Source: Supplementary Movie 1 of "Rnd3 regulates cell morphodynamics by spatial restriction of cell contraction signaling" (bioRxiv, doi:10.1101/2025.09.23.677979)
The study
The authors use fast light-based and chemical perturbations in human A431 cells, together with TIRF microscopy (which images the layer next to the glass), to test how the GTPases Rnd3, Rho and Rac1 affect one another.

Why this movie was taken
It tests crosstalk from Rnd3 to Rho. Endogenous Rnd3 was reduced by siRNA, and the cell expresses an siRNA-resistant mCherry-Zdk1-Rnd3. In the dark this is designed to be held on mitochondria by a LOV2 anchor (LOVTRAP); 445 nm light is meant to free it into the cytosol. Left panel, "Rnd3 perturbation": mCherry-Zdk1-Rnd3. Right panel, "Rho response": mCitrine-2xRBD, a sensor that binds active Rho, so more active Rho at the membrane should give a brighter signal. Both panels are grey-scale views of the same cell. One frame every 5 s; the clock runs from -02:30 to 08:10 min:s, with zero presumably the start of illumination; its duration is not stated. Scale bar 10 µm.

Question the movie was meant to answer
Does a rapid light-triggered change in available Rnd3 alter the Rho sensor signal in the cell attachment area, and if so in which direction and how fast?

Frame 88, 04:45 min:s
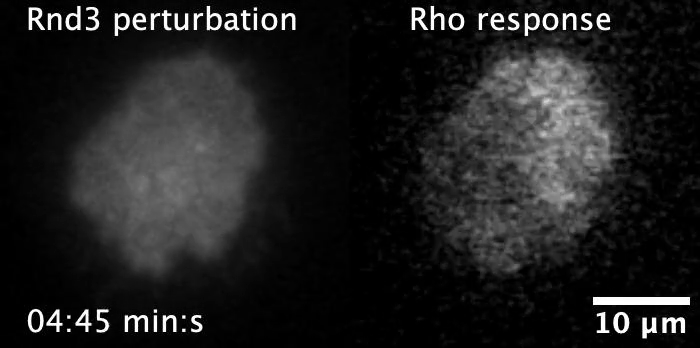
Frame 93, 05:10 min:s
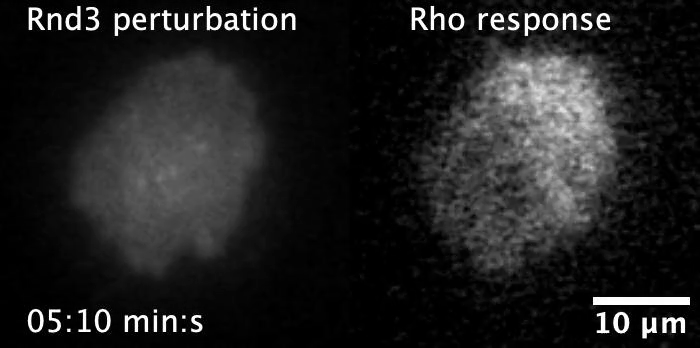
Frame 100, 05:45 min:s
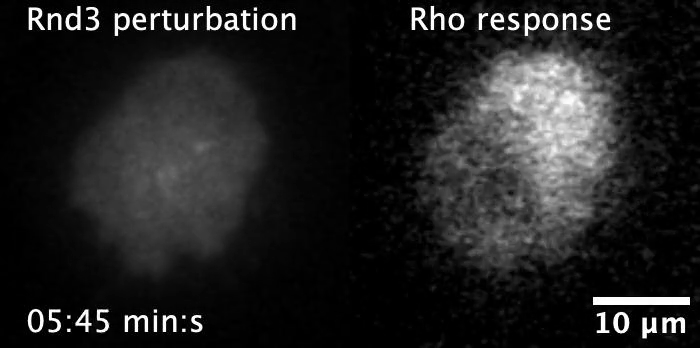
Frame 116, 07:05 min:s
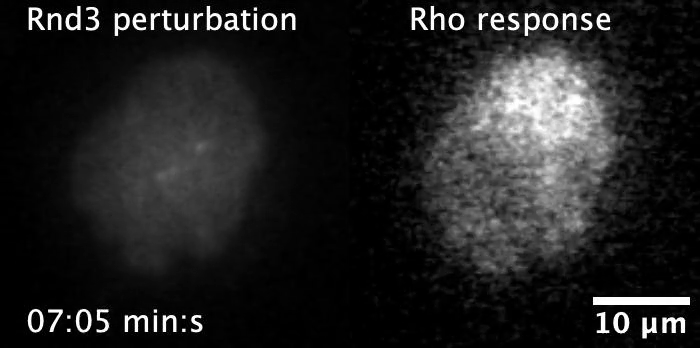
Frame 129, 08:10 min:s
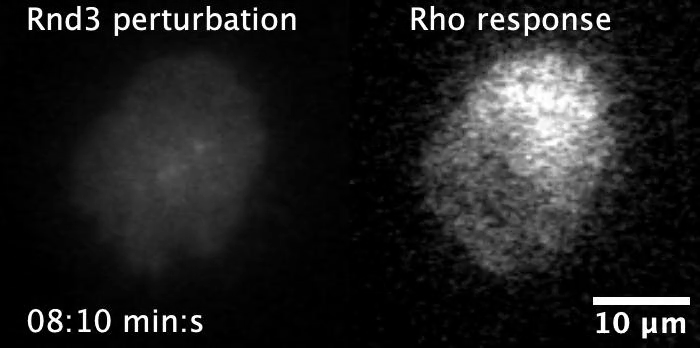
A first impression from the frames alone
Rho returns in a different pattern after Rnd3 recapture, with a lasting overshoot at one cell end. Seen: before light the 2xRBD signal is strongest along the middle of one side. After mCherry falls, the strongest zone gathers at the end away from the notch (compact by frame 103, peak near 107). It stays there to frame 129 at roughly 1.5 times its pre-light strength, while the part nearest the notch remains below its pre-light level. A purely reversible brake on a fixed GEF map should restore the old pattern. Inference: the few minutes of inhibition may have reset a self-amplifying Rho system so that another site won. Other options are that GEF, adhesion or myosin distribution changed while Rho was low, or that the zone drifted spontaneously. No outline change explains it.

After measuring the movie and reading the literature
Rho returns at a different cell end
In the one cell filmed, after a freed Rho inhibitor was pulled back onto mitochondria, active Rho came back brightest at one end of the cell instead of along the side where it was strongest before, but whether the inhibitor caused the shift is untested.

This rests on one cell and one light cycle. The tests that could assign a cause (unlit or empty-release cells with Rho maps, repeated cycles) are not among the supplied movies, so cause and mechanism are untested.

What is seen: in an Rnd3-depleted A431 cell, Rho is brightest in two patches along one flank. Freed Rnd3 dims it for about four minutes. After recapture Rho is brightest at the end away from the notch, about 7 µm along the cell. That end reaches 1.59 times its pre-light level and holds for over two minutes; the notch-side patch recovers only to 0.77. Whole-cell Rho ends only 10-15% up, so this is mostly redistribution. Outline and mCherry map hardly change, so movement or altered distance from the glass is not the main cause.

The proposed reset is not established. The end was already gaining on the notch-side patch before light (41±6 units per minute in frames 13-31), was flat during release (0.8±1.1), and gained again at recapture (49±2.5). The first minute was flat, so the early gain may be a fluctuation. During release the map still resembled the old one (0.89).

Unlit cells give a mixed benchmark. After centring, an equally large loss of map similarity over eight minutes occurs in 1 of 20 windows of the Rnd3-knockdown cell and in 20 of 20 of the control cell, but the latter has weak contrast and migrates. A local gain as large as here (1.87-fold) occurs in 0 of 40 windows; the maximum is 1.61. So rearrangement of this kind is ordinary, but its strength here is not matched. Windows overlap, there is one cell per condition, and display offsets are unknown.

I favour a spontaneous rearrangement, of the kind the authors describe after Rnd3 loss, that resumed when Rnd3 was recaptured (about 50%), over a reset (about 25%). The narrow novel reading is that Rnd3 paused this site-to-site shift. Subtracting a cytosolic floor does not remove the pause, but the rest of the map kept changing, so I give it 14%.

The paper measures only whole-area Rho, with no overshoot in the average. Its kymograph seems to cross the gaining end, so that part is plotted without comment; the losing side is not. The nearest opened paper, PMC7710677, tunes Rho dynamics reversibly by releasing GEF-H1; the passages read report no relocated zone.

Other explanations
1. Inhibition reset a self-amplifying Rho system so another site won (about 25%). For: fastest change follows recapture and then plateaus; amplitude exceeds 40 of 40 unlit windows. Against: shift already present before light; the old pattern persisted during release (0.89); one cycle in one cell.
2. GEF, adhesion or myosin distribution changed while Rho was low (about 15%). No marker; untested. Overlaps rival 1.
3. Uneven residual Rnd3 (about 7%). For: residual mCherry is higher where Rho recovers less (Spearman -0.37; -0.46 with amount released). Against: residuals small, points spatially correlated, and the notch side loses 23% with almost no residual.
4. Drift, focus, volume, bleaching or display artefact (about 3%). Against: opposite-sign changes inside an unchanged outline and a nearly flat mCherry map. Display offset can still inflate fold values.

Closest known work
Nearest: PMC7710677 (Kamps 2020; passages opened). LOVTRAP release and recapture of GEF-H1 in U2OS, reversible switching of Rho dynamics. Same tool and Rho feedback; differs in adding an activator, and the passages read report no relocated zone. What is left as new: a changed Rho map, with gain at one end and loss at another, after a pulse of an inhibitor (1 cell).
PMC4802415 (opened): Rac1/RhoA hysteresis under PAK inhibition; history dependence without Rho maps.
PMC11966648 (opened): Rho/GEF-H1/myosin model with bistability; theory only.
PMC10724141 (opened): same group, A431 Rac-to-Rho crosstalk; no Rnd3 release.
PMC13279283 (opened): long-range Rho/Rac positioning in HL-60; different cause.
PMC4905281, PMC10659369: abstracts only.
Graessl 2017 could not be opened.

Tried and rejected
- Drift/focus/volume: outline and mCherry map stable.
- Noise: odd/even maps agree.
- Saturation: small.
- Bleed-through: Rho panel falls as mCherry rises.
- Bleaching: opposite-sign changes.
- Cytosolic floor as the cause of the flat release period: not supported.
- Cell movement as the cause of map change in Movies 9/10: centring widened rather than removed it (knockdown minimum 0.65 to 0.47); noise is not the cause (odd/even at least 0.92).
- 'Starts only at recapture': rejected.
- 'Whole pattern frozen by Rnd3': rejected.
- Movie 8: segmentation failed on early frames; its numbers in a check are discarded.
- Regions were chosen after seeing the maps, and frames 13-31 after seeing the trace; over all of frames 1-31 the rise is 21±3 units/min.

